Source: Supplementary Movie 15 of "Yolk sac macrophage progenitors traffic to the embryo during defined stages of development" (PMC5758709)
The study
The authors use genetic fate mapping and intravital microscopy of mouse yolk sacs and embryos to study the behaviour of early macrophage progenitors and the routes they may take during development.

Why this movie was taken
It films the yolk sac of a Kit-MerCreMer reporter embryo at E10.5, after one dose of 4-hydroxytamoxifen to the mother at E8.5. Cells expressing Kit around the pulse, and their descendants, become green. KIT is used as a marker of erythro-myeloid progenitors. The movie list gives the reporter as Rosa26-eYFP, but the main text gives Rosa26-mT/mG (GFP after recombination), so the exact green protein is unsure. Single panel, green channel only, apparently widefield epifluorescence; no separate vessel marker is described. The authors note that yolk sac tissue is autofluorescent. The printed clock runs from 0 to 46 sec. Scale bar 100 µm.

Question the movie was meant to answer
Where are the pulse-labelled cells in the living yolk sac, and does any of them change position during the recording, and if so how?

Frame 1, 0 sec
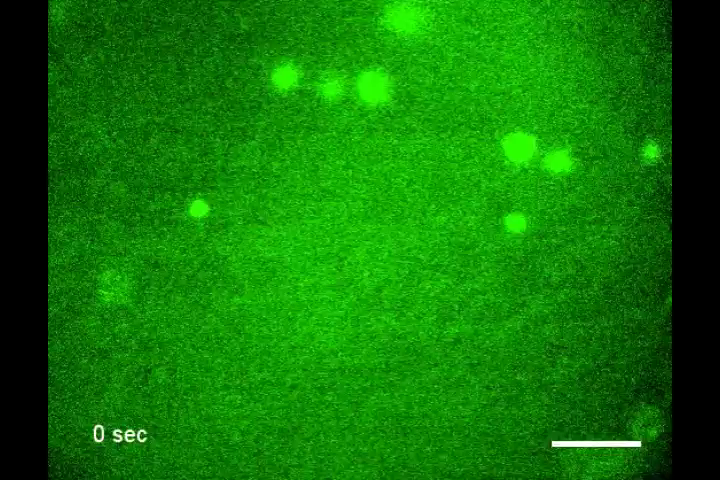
The yolk sac at E10.5 is a thin, vascularised membrane in which blood runs between outer mesothelium and inner endoderm. Its blood islands and haemogenic endothelium produce erythro-myeloid progenitors (EMPs), which are known from other work to express KIT, to give rise to macrophages, red cells and other myeloid cells, and to seed the fetal liver through the circulation once the heart drives flow. The tamoxifen pulse at E8.5 permanently marked cells expressing Kit around that time, so the reporter shows ancestry: two days later a labelled cell may still be an EMP or already be a descendant, and some may be non-haematopoietic.

At the start, labelled cells are sparse. About nine bright, rounded cells lie scattered, some in a short row of three and a close pair, and none shows obvious processes. Rounded form fits progenitors or blood-borne cells, but widefield blur would hide fine protrusions and enlarges the cells' apparent size. The fainter ring-like bodies could be out-of-focus cells or autofluorescent tissue, which probably also contributes to the diffuse background.

Vessels are unmarked, so the row only hints at a shared channel. Over 46 seconds, passive carriage by blood could move a cell far, whereas crawling would shift it only by micrometres.

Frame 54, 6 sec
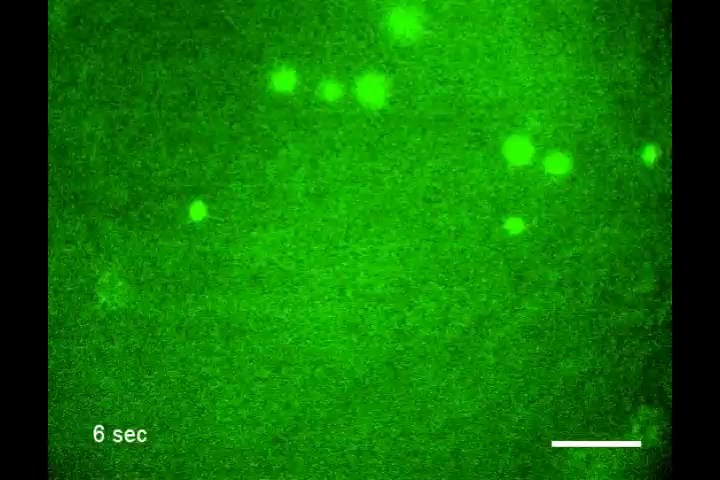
The labelled population now separates into cells held in place and cells carried by blood. The original nine keep their spacing, sharing only a few micrometres of tissue drift, so they are probably lodged in tissue or attached to vessel wall; six seconds is too short to judge crawling.

Other labelled cells pass through in a consistent direction. In the first two seconds a rounded cell appears in the lower central tissue, lies just below the right-hand group's lower cell about 0.4 sec later, and leaves as a streak beyond the outermost anchored cell. Steps of roughly 155 µm in 0.4 sec, near 400 µm/s, rule out crawling and fit passive carriage. A burst follows at 3–4 sec: cells enter from the left and lower edges, three at once smear into streaks roughly 50–75 µm long, then compact cells replace them. The streaks are paths travelled during one exposure, and their differing orientations suggest branching vessels. The alternation of compact and streaked cells probably reflects slow and fast phases of heart-driven flow. From late 4 sec a very dim cell also passes below the row of three and above the close pair.

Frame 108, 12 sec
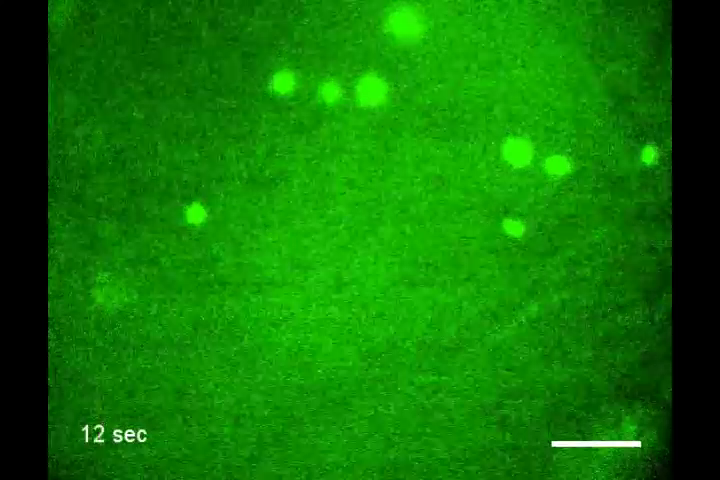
Blood flow keeps delivering labelled cells through the yolk sac while the original nine stay put, their spacing unchanged apart from a shared drift of a few micrometres. Over 12 seconds they behave like cells anchored in tissue or on a vessel wall, though slow crawling remains untestable.

One passer can be followed almost step by step between 7 and 9.5 sec. A blurred cell enters below the isolated left-hand anchored cell, turns up toward the tissue below the row of three, crosses the gap before the close pair, lies against the pair's smaller cell, and probably leaves as a streak near the outermost anchored cell. It covers about 80–155 µm every 0.4 sec and is mostly compact, so each exposure probably caught it in a slower phase of pulsatile flow. The dim cell seen just before took nearly the same steps, which supports a shared vessel running past the row and the pair.

Farther below, a ring-like cell sharpens as it moves to the right-hand edge at 8–9 sec, probably in a deeper vessel rising toward focus. Only two faint passers at 10 sec and a faint streak at the edge follow, which more likely reflects sparse labelling than halted flow.

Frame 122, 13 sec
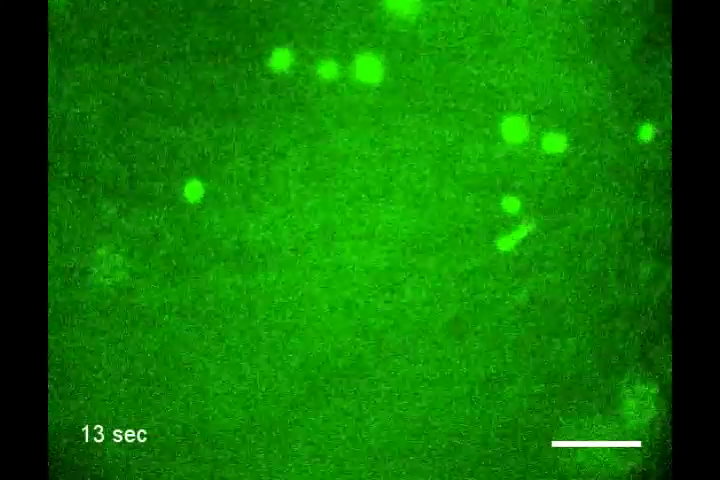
Blood flow appears to carry one labelled cell along a curved route. A blurred round cell enters the central area well below the anchored cells, then a bent streak appears nearer the right-hand group, and finally a straighter streak lies just below that group's lower cell. The streaks line up with the path, so this is probably one cell travelling at least 200 µm in about 0.8 sec, although several cells using one channel cannot be excluded. Such speed again fits passive carriage, not crawling. The bend suggests a curved vessel, and the route is nearly that of the cell at 1 sec and passes where cells lay at 4 sec, supporting a repeatedly used channel that carries blood in one direction.

The anchored cells also shift together by about 25 µm within a second, far more than before, yet keep their spacing. That is whole-tissue movement, perhaps from the embryo or its handling, and not migration; it strengthens the case that these cells are held in the tissue or on vessel walls.

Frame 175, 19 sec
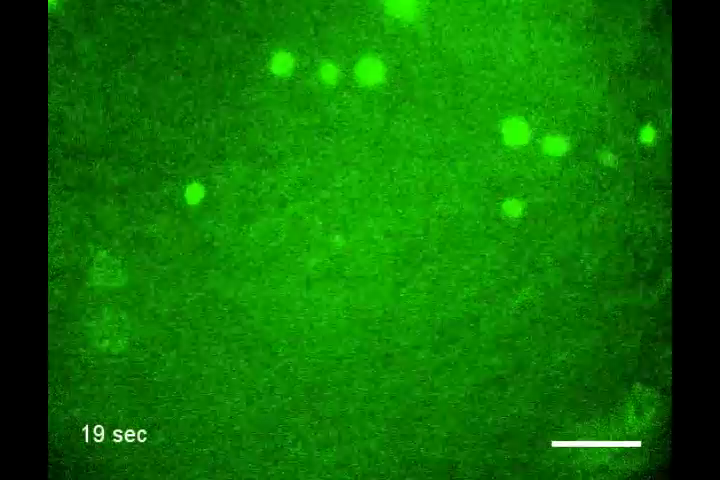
Blood clears the fast cell from view and then brings only a sparse trickle of labelled cells, while the anchored nine stay put. The streaked cell below the right-hand group is gone by 14 sec, as expected for a cell in transit, and no clear passer follows until 17 sec. The gap probably reflects how rarely labelled cells circulate; unlabelled blood cells are invisible here, so it does not show that flow stopped.

A small, dim cell then makes a complete passage. Between 17 and 19 sec it appears below and beyond the isolated anchored cell, smears toward the row of three, and lies in turn below the row, in the gap before the close pair, just above the pair, and between the pair and the outermost cell. Its even steps of about 80–110 µm per 0.4 sec, roughly 200–290 µm/s, make one cell the simplest reading. The cell at 7–9 sec took nearly the same route in the same order, so a shared vessel is likely.

At 19 sec a second ring-like body also appears beside the persistent one on the left. Its sudden arrival favours a defocused labelled cell, perhaps in a deeper vessel, over fixed autofluorescent tissue, at least for this body.

The anchored cells keep their spacing to within a few micrometres, so no crawling is evident.

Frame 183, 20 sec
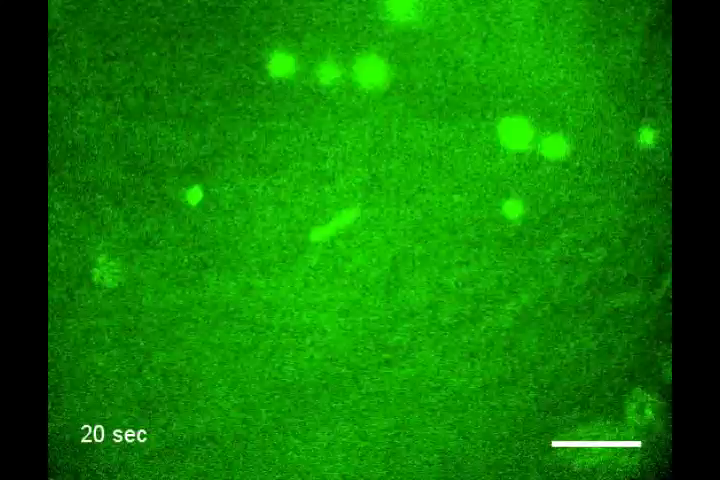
Blood flow probably carries a labelled cell across the yolk sac toward the row of three and the right-hand group. A slightly oval cell appears below the isolated left-hand anchored cell, and within about half a second it is replaced by a streak roughly 65 µm long, centred some 120 µm farther on. The streak points roughly along the line between the two positions, so one cell picking up speed with a pulse of flow is the simplest reading, though two cells remain possible.

The second ring-like body vanishes as the oval cell appears, supporting the idea that it was a defocused cell. It lay roughly on the same line, so it may even have been this cell before it came into focus. The faint cell near the close pair also clears.

The anchored nine keep their spacing. They look larger and softer because focus shifted, not because the cells swelled, and still show no crawling.

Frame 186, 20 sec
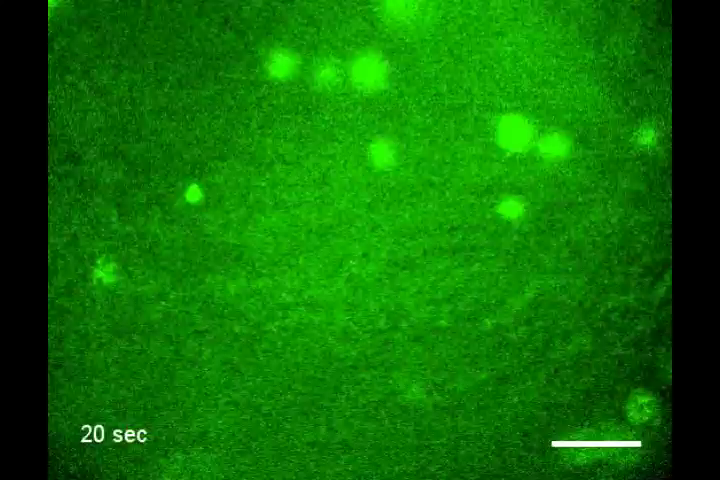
Blood flow is probably still carrying the same labelled cell, now into the tissue below the row of three. The streak is gone, and within the same clock second a rounded cell sits about 95 µm from the streak's centre, some 90 µm short of the row's rightmost cell. Covering that distance in about 0.4 sec fits passive transport and is far too fast for crawling. The new position lies off the streak's axis, so a single cell would have followed a bend. It is close to where cells lay at 8 and 18 sec before moving on to the close pair, so the same curved vessel is probably in use. Its rounded image suggests it slowed between heartbeats, though a second cell arriving from another vessel is possible.

The anchored nine keep their spacing, with only 1–3 µm of drift. Several blur while the lower-right ring-like body sharpens in place, so that body probably lies at a different depth and is fixed, whether a cell or autofluorescent tissue.

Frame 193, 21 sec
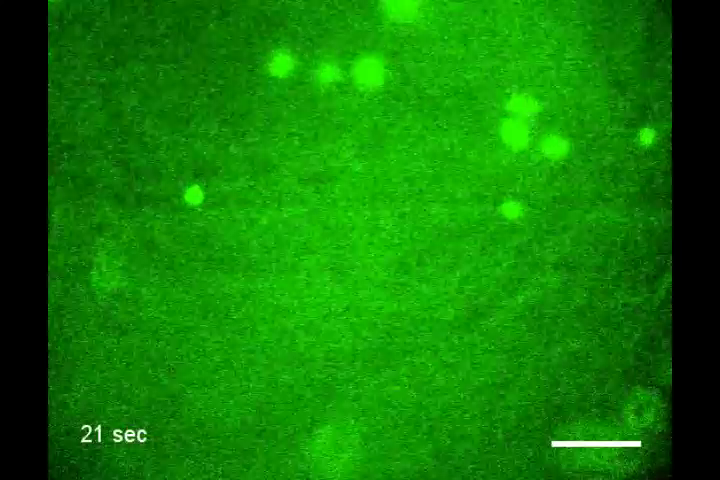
Blood flow probably carries the labelled cell onward past the row of three to the close pair. It first reaches the gap between them, about 90 µm on, and then lies against the pair's larger cell after another 75–80 µm. That is roughly 170 µm in about 0.8 sec, far too fast for crawling. Cells made the same steps at 8–9 and 18–19 sec, so a shared channel is now well supported, although no vessel is marked. The contact could be brief slowing, adhesion or simple overlap at different depths; one frame cannot show arrest.

A large, defocused body also enters at the lower edge and shifts by about 45 µm, probably a labelled cell in a deeper or shallower vessel.

The anchored nine keep their spacing and sharpen while both persistent ring-like bodies blur, consistent with those bodies lying at a different depth.

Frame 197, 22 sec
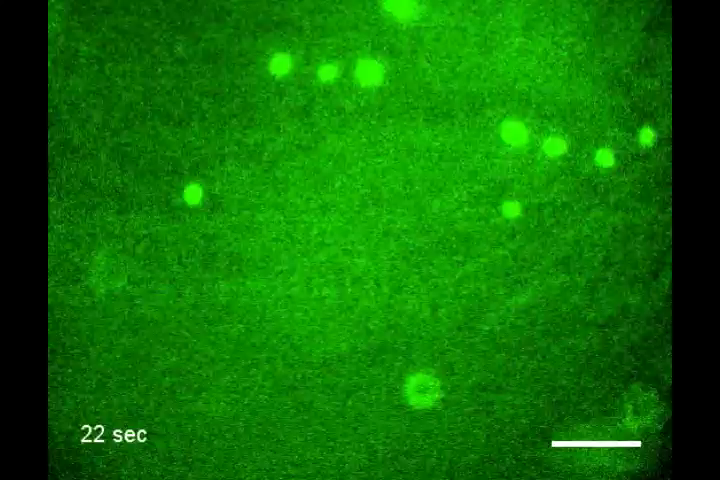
Blood flow probably carries the passing labelled cell on past the close pair, so its contact there was a brief slowing or simple overlap, not lasting adhesion. The cell is gone from beside the pair's larger member, and a similar round cell now sits between the pair and the outermost anchored cell, about 110 µm farther along in the same general direction. Cells lay within about 10 µm of this spot at 6 and 19 sec, which strongly supports a repeatedly used vessel.

The defocused body at the lower edge has probably also advanced, by about 115 µm, becoming a brighter, smaller ring as it nears the focal plane. Its path diverges from the first cell's, suggesting a separate vessel, perhaps one changing depth. This ring shows that defocus can give a mobile labelled cell a ring-like outline, so the persistent rings could be cells too, though autofluorescence remains possible.

The anchored nine keep their spacing, still without detectable crawling.

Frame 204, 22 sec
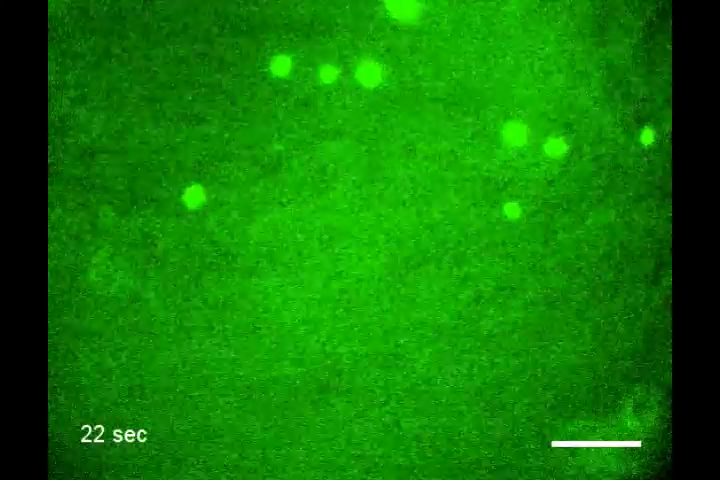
Blood flow probably speeds up and clears both passing labelled cells. The cell between the close pair and the outermost anchored cell goes first, with no sign of lodging. The ring-like cell in the lower part of the tissue disappears from its position, and a streak nearly 70 µm long appears about 220 µm away, beyond the right-hand group's lower cell, before it too vanishes, all within the same clock second. The streak points roughly along the line from the ring, so a single accelerating cell is the simplest reading, though a second cell is possible. It is also narrower than the ring and sharpest at its far end, which fits a vessel bringing the cell toward focus. Both cells leaving together suggests one heart-driven pulse reaching separate vessels.

The anchored nine withstand this movement, keeping their spacing with only 1–3 µm of shared drift, consistent with cells adhering to vessel wall or lying outside the flow. They still show no crawling.

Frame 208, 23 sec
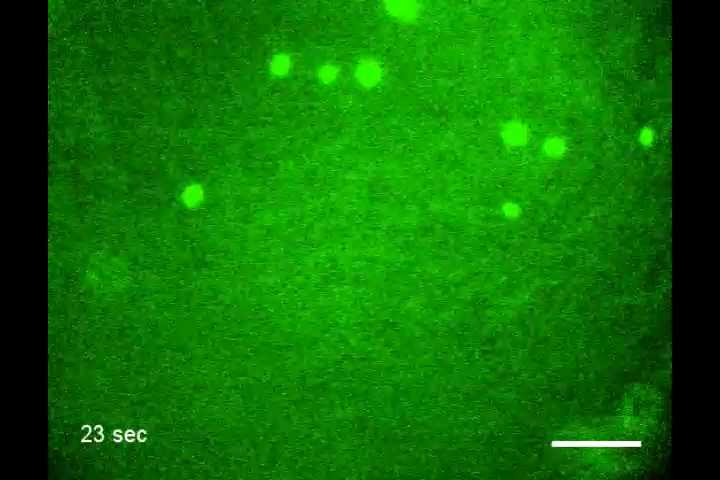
The yolk sac circulation brings no recognisable labelled cell through during this interval, and neither passer from the last pulse returns. This is expected if labelled cells are rare in the blood. Unlabelled blood cells cannot be seen here, so the quiet spell does not tell us whether flow slowed or continued.

The anchored nine remain in place, their spacing unchanged apart from about 1–2 µm of shared tissue drift. None has detached after the pulse that probably swept the other two away, so they still fit cells attached to vessel wall or sitting outside the flow, though less than a second is too short to test for crawling. Both persistent ring-like bodies also stay put, faint and blurred. That separates them from the mobile ring seen earlier, but still does not show whether they are defocused, stationary cells or autofluorescent tissue.

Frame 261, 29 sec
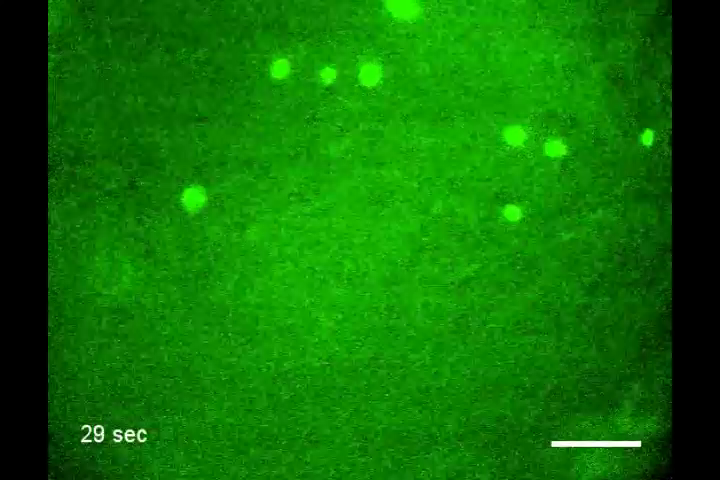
Blood flow probably brings at least three labelled cells through the lower yolk sac after a short quiet spell. A large, defocused body enters from below at 24–25 sec, moves about 65 µm and then probably nearly 190 µm toward the right while sharpening, as the ring-like cell did at 22 sec. That suggests a shared vessel that changes depth. A second cell follows at 25 sec but turns upward: it sharpens in the central tissue at late 25 sec, lies about 85 µm nearer the right-hand group at 26 sec, and a streak at the right-hand edge 0.4 sec later is probably its exit. This resembles the route at 1 and 13 sec, so the lower stream probably divides. A third, small elongated cell appears on that upper branch at 27 sec and is gone by 28 sec. All move far too fast to be crawling.

Most of the anchored nine keep their spacing to within a few micrometres. The row's leftmost cell is the exception: it has slipped gradually by about 5 µm relative to its row neighbours since the start, which could be creeping, local tissue deformation or changing focus. None has detached by 29 sec.

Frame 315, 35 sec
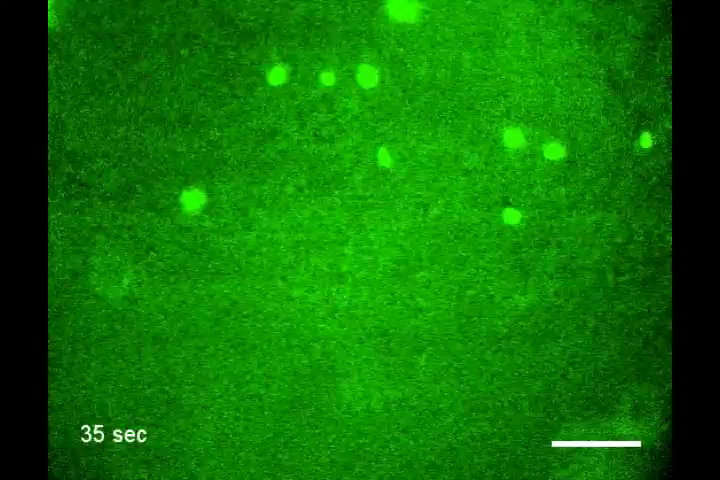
Blood flow delivers labelled cells more often than in the preceding quiet spells. A rounded cell in the central tissue at 30 sec is replaced 0.4 sec later by a streak near the right-hand edge, about 270 µm on. Meanwhile a separate defocused cell enters from below, sharpens, and leaves farther down that edge by 31 sec. Between 32 and 33 sec several cells cross together on these same two lines, one passing below the right-hand group's lower cell and others below it. Compact cells and streaks alternate, as expected for pulsatile carriage. They have left by 34 sec, but two more cells are then already present, one in the lower tissue and one between the isolated anchored cell and the row. The second probably becomes the small, elongated cell that lies about 90 µm below the row's rightmost cell at 35 sec, near where cells passed at 8, 18 and 20 sec.

The anchored nine persist. The row's leftmost cell shifts about 5 µm more relative to its neighbours over these six seconds, continuing its gradual slip. That would be unusually fast for macrophage-type crawling, so creeping along a vessel wall, local tissue deformation and changing focus remain possible.

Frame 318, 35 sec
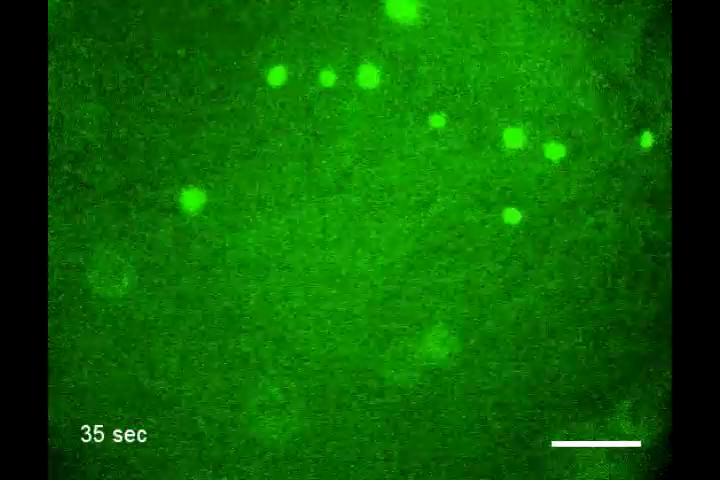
Blood flow probably carries the small labelled cell from below the row of three into the gap before the close pair, about 70 µm on within the same clock second. Labelled cells took nearly the same steps at 8, 18 and 20–21 sec, so a further passage in the same order and direction makes a shared vessel very likely here, although the vessel itself is unmarked. The cell now looks rounder. Its earlier long axis lay roughly along the way it had come, across the way it then went, which fits a bend in the vessel with motion blur or brief deformation.

Meanwhile a large, defocused body appears in the lower central tissue, with a fainter patch beside it and a faint ring lower still. These are probably labelled cells entering at another depth, but one frame cannot show their direction.

The anchored nine keep their spacing to within 1–2 µm. Less than half a second is too short to show whether the slow slip of the row's leftmost cell continues.

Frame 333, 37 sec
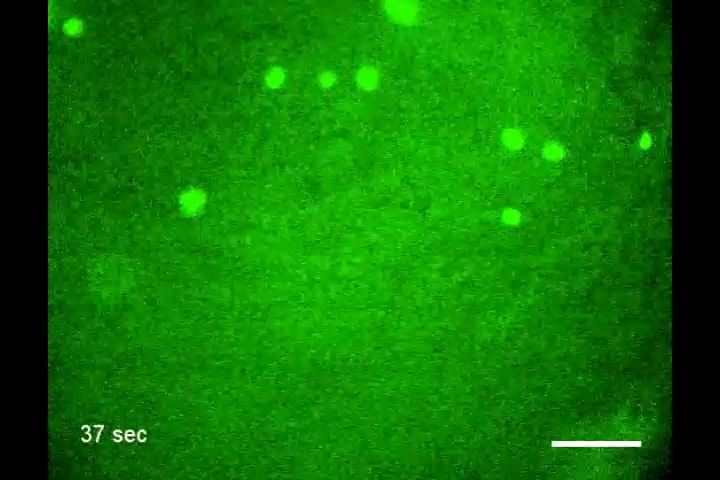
Blood flow probably carries three labelled cells through the yolk sac together, in at least two vessels. The small cell leaves the gap, appears blurred just above the close pair's larger cell, then overlaps the smaller one about 75 µm on, and has left by the next view. At least four cells passed the pair this way before it, so a shared route is well supported, and the brief contact again gives no sign of arrest.

Below, two defocused cells advance in the same general direction. The leading one is probably the earlier central body. The other probably came from the faint ring lower in the tissue. It then stretches into a streak nearly 60 µm long on the upper branch while the leader sharpens along the lower branch, fitting a fast phase of flow and vessels changing depth, though these links remain inferred. A final streak at the right-hand edge of view lies where upper-branch cells left before, so it is most likely the streaked cell leaving.

Another cell enters at upper left and moves only about 20 µm, consistent with slower flow. The anchored nine keep their spacing within a few micrometres, without detectable crawling in so short a time.

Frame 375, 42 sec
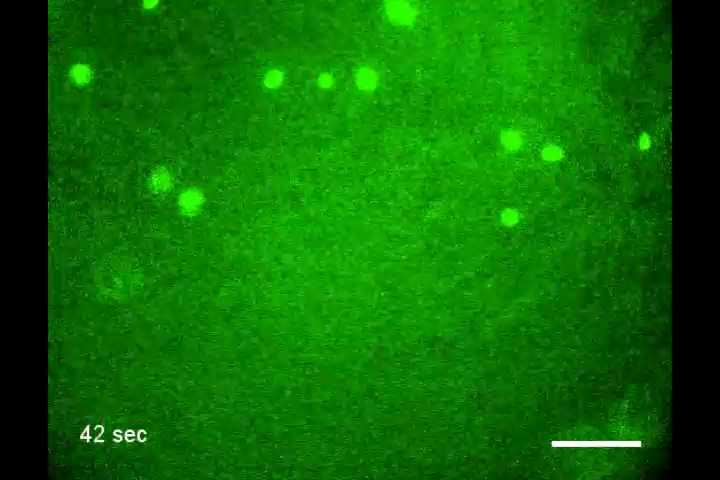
Blood flow carries labelled cells through the upper-left yolk sac at unequal speeds, probably in narrow or slowly perfused vessels. The cell that entered earlier moves inward in small steps of about 15–20 µm per 0.4 sec, elongates, and then turns toward the upper edge at late 39 sec. The cell that lingers there until 42 sec is probably the same one; it shifts only 5–10 µm in nearly two seconds. That could be slow flow or rolling along the wall, and is still fast for macrophage crawling.

Two more cells enter from the left. One advances about 30 µm, so the cell near the earlier entrant's place is a newcomer. The other, defocused, covers about 75 µm in under a second and nears the isolated anchored cell, without contact so far. Below, a defocused cell at 38 sec is probably followed by another, which sharpens in the central tissue and is replaced by a streak at the right-hand edge 0.4 sec later.

The faint left ring, in place until about 40 sec, starts moving inward and has shifted roughly 15 µm by 42 sec. It is therefore probably a defocused labelled cell beginning to creep in slow flow, not fixed background.

The anchored nine keep their spacing, with about 2 µm of shared drift.

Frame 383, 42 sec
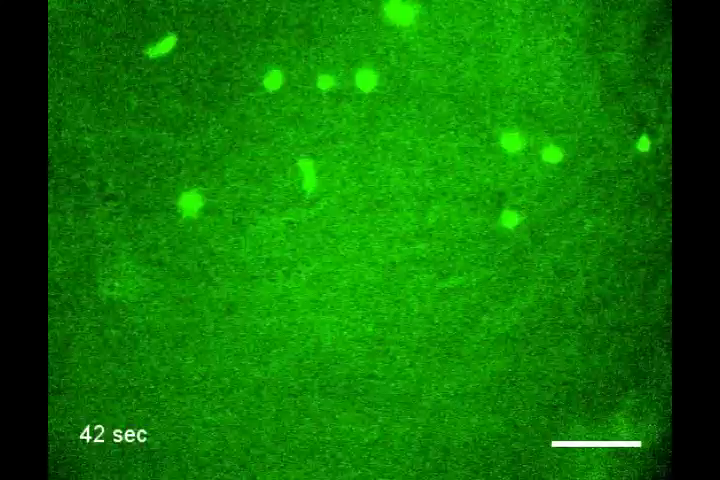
A surge of blood flow probably moves all three passing cells within this clock second. The defocused cell near the isolated anchored cell passes beside it and reaches the tissue below the row of three, roughly 115 µm on, then advances another 50 µm. It sharpens, so its vessel probably nears the focal plane. Its long axis first follows its path, then swings almost perpendicular as it becomes bent and about 40 µm long. That suggests a turn into a curved vessel, with motion blur, squeezing in a narrow channel, or both.

The left-hand entrant probably travels inward about 75 µm, then 20 µm more, elongating along its path as its predecessor did, which hints at a shared vessel. The slow upper-edge cell disappears, so it was not firmly arrested. It could instead be the cell that now appears inward. The faint left ring creeps on by only about 10 µm, so whatever drives the faster cells hardly reaches it.

The anchored nine, including the isolated cell, hold their spacing with about 2 µm of drift, again showing no detachment or detectable crawling.

